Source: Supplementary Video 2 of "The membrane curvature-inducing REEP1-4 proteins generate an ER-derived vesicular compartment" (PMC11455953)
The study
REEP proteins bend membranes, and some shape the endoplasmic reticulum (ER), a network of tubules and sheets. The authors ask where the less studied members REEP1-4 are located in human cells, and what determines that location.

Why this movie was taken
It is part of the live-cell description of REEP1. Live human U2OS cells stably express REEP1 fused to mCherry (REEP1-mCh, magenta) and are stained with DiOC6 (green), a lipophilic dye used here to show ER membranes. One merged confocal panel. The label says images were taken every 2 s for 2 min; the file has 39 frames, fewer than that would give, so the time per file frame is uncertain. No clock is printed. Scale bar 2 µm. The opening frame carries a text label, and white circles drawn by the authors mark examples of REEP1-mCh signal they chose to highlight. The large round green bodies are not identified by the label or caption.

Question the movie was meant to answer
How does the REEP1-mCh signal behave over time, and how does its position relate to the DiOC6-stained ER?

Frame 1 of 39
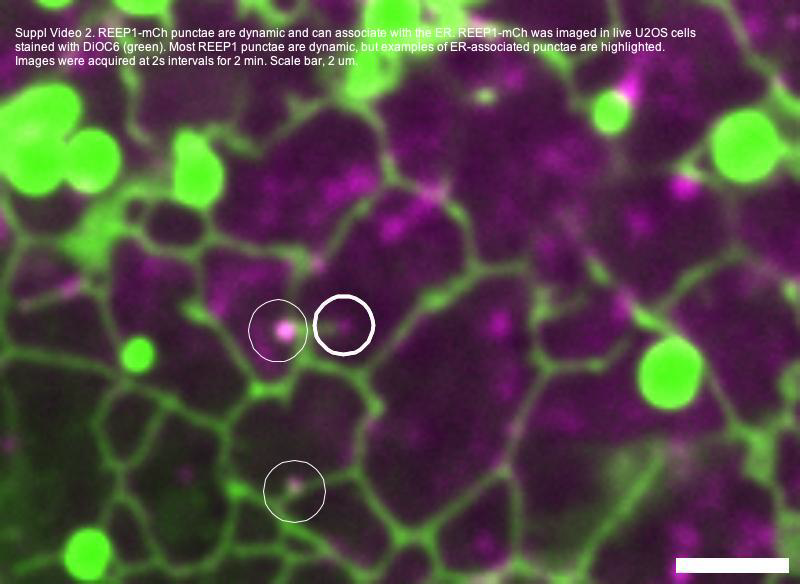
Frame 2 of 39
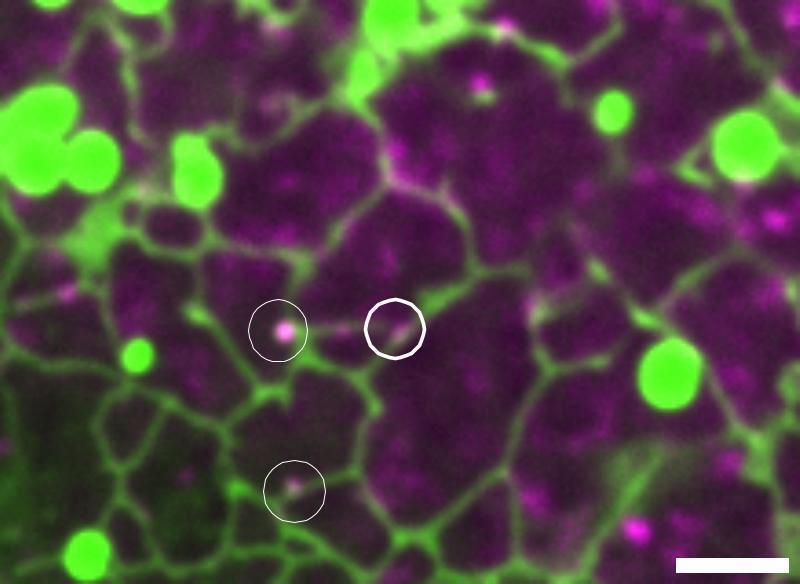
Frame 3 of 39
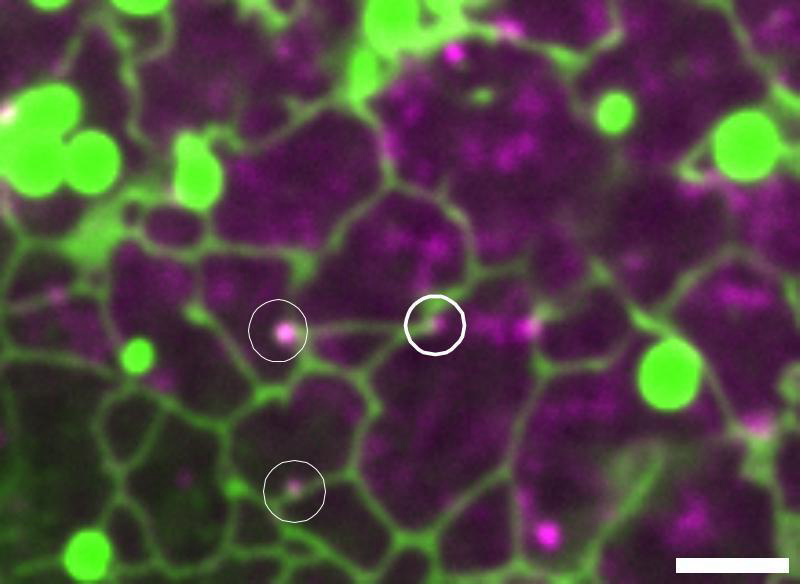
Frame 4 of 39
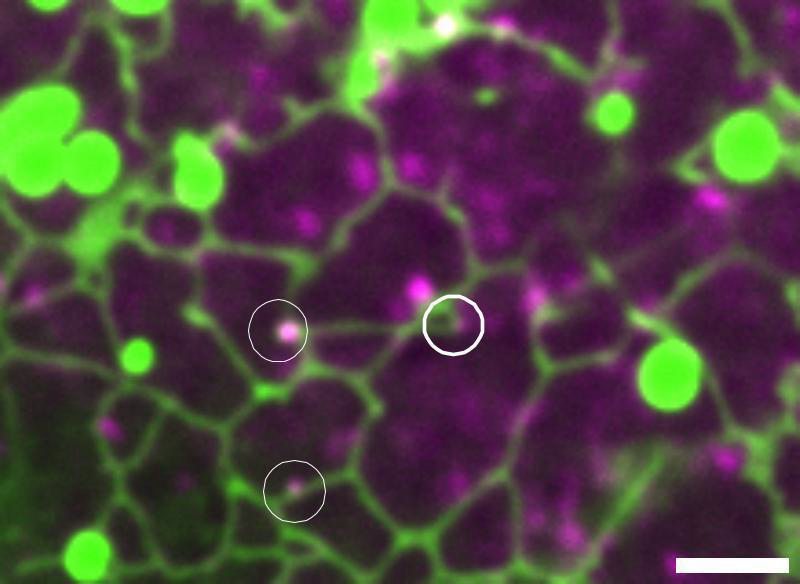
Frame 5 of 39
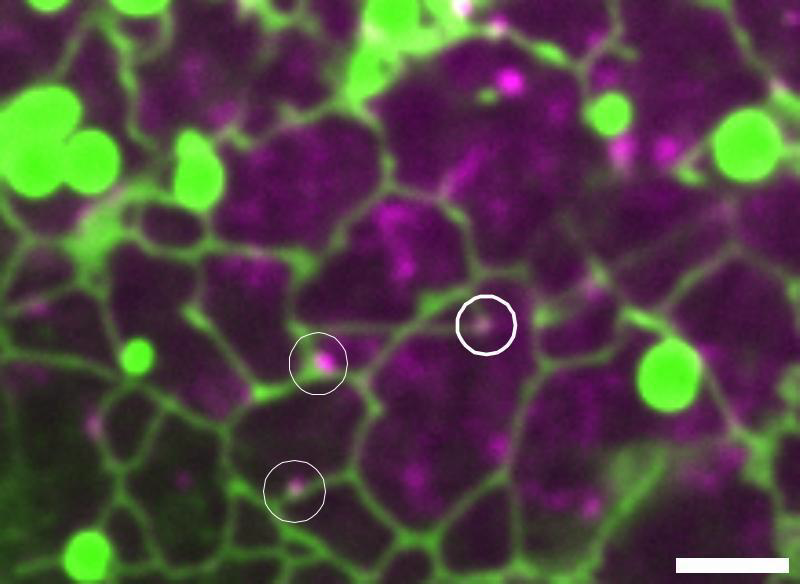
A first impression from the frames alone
REEP1 stays at the leading edge of a growing ER tubule that passes a crossing without stopping. REEP1 and the end of the DiOC6 strand advance together over several frames along nearly one line, and the punctum does not stop where it meets another tubule. The tubule behind has no REEP1 coat. A membrane-shaping protein at the tip rather than along the shaft is not what a tubule-coating role predicts. Inference: REEP1, or the carrier bearing it, is coupled to the pulling site, perhaps hitchhiking or linking to a microtubule. It is one event, and another tubule extended at frame 12 without a bright cap, so a causal role is not shown.

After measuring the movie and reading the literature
REEP1 spot rides a growing ER tip
In two events, both picked out by the authors, a spot of the membrane-bending protein REEP1 travels at or just ahead of the end of a growing ER tubule and passes an existing tubule; the authors' captions already report the tip ride, and what drives it was not tested.

The endoplasmic reticulum grows new tubules by having their ends drawn along microtubules. The first reader saw a REEP1 spot at the end of one. It is there, and the authors' own thick circle follows it in frames 1-14. What drives it could not be tested: these movies carry no microtubule or motor marker and no REEP1 depletion, and my automatic tip census failed its positive control.

The spot moves a net 5.5 µm on nearly one line, 0.4-1.0 µm per frame up to frame 8 and 0.2-0.4 afterwards. The DiOC6 strand lengthens behind it, passing the first crossing in frames 3-5 and reaching the second tubule by frame 7. It does not stop at the crossing, though its smallest early steps fall there. The spot is dim: in single frames it exceeds 79-97% of random positions, and 9.7% of shifted paths match its mean. Its steadiness is what stands out: 0 of 1,737 shifted paths kept as high a minimum. In frame 1 it lies on almost no DiOC6, so 'at or just ahead of the end' is the safer wording. Shaft mCherry in frames 5-7 is near cytosol level. Bleed-through and drift are too small to explain the spot.

The first reader stopped too soon. At frame 8 the strand between the first crossing and the second node has gone, while the spot carries on to frame 14 with a short new strand from that node. This may be a hand-over between tubules, but fusion, snagging or focus change would look alike, and it is one event.

Supplementary Video 3 shows a second case by eye: a spot leads a new tubule, passes an ER strand in frames 7-9, and parks. So the count is two events, both author-selected. In Video 1 about 3 of the 12 longest new-strand candidates show a spot at the end and most do not (informal). The claim is that REEP1 can be at a growing tip, not that it usually is.

The likeliest reading is a REEP1 vesicle or patch attached to, or part of, a tip drawn along a microtubule: REEP1 vesicles often align along microtubules and do not extensively overlap common endosome markers. Nothing shows that REEP1 drives growth, and passing a crossing is expected of a tip on its own track.

The source paper is the nearest known result. Its Video 2 description reports the ride, its Results cite Videos 2-3 for tips, and the review file shows the authors withdrew the tip-generation claim. Only the crossing and the lost strand go unmentioned in the passages read. The finding is real and largely the authors' own.

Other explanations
1. REEP1 sits on another organelle that pulls the ER (endosome or lysosome hitchhiking), about 15%. For: contacts with late endosomes and lysosomes are reported to remodel the ER. Against: no major overlap with Rab5, Rab7, Rab11 or ATG9A, though by bulk correlation, not at tips.
2. REEP1 actively causes extension, about 10%. For: the authors' hypothesis that budding and fusion let tubules grow and shrink. Against: new tubules without an obvious cap; no perturbation.
3. Chance coincidence of an independent vesicle with a growing tip, about 10%. For: single frames are ordinary, the mean is matched by 9.7% of shifted paths, and both events were selected. Against: 0 of 1,737 shifted paths match the minimum; a second event.
4. Bleed-through of a bright DiOC6 tip: rejected. The fitted slope of blue on green is about 0.08-0.18, too little for a 40-65 unit excess at green levels of 33-135, and the brightest green bodies are dark in blue.
5. Drift: rejected. Field drift is at most 6.5 px in y and 0.3 px in x, against 303 px of travel in x.

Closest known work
Nearest: PMC11455953, the source paper (opened): same movie, same event, captioned. Left as new: only the unremarked crossing and the loss of the trailing strand, in one event.
PMC8355327 (opened, passages): tip attachment complexes, and contacts with mitochondria, late endosomes, lysosomes and microtubules remodel the ER, citing Guo 2018; no REEP1 in the passages read.
PMC7090928 (opened, passages; abstract): ER tubules extend by motor transport and by microtubule tips; reconstitution, no REEP1 in the passages read.
PMC11318672 (search abstract only): REEP5 and mitochondrial hitchhiking on tubular ER; different REEP and organelle.
Rab10 at growing ER tips and lysosome-led ER growth are recalled from memory; searches did not return them.

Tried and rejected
An endpoint census of skeleton ends gave 33 events in the main movie and 330 in Video 1, too many false ends to use. A new-strand detector found nothing and crashed; relaxed, it gave 6 candidates in the main movie, most not clean extensions, and missed the circled event, so it fails its positive control and its counts are not evidence of absence. One of those six (y 304, x 61, frames 6-8) has a spot at a short spur and was not pursued. The Video 3 peak tracker jumps between spots at frames 5-6 and 10, so its steps there are unreliable. A first shift null searched a smaller disc than was used to pick the spot (1.2% for the mean) and was replaced by a matched one (9.7%), which weakened the mean test.

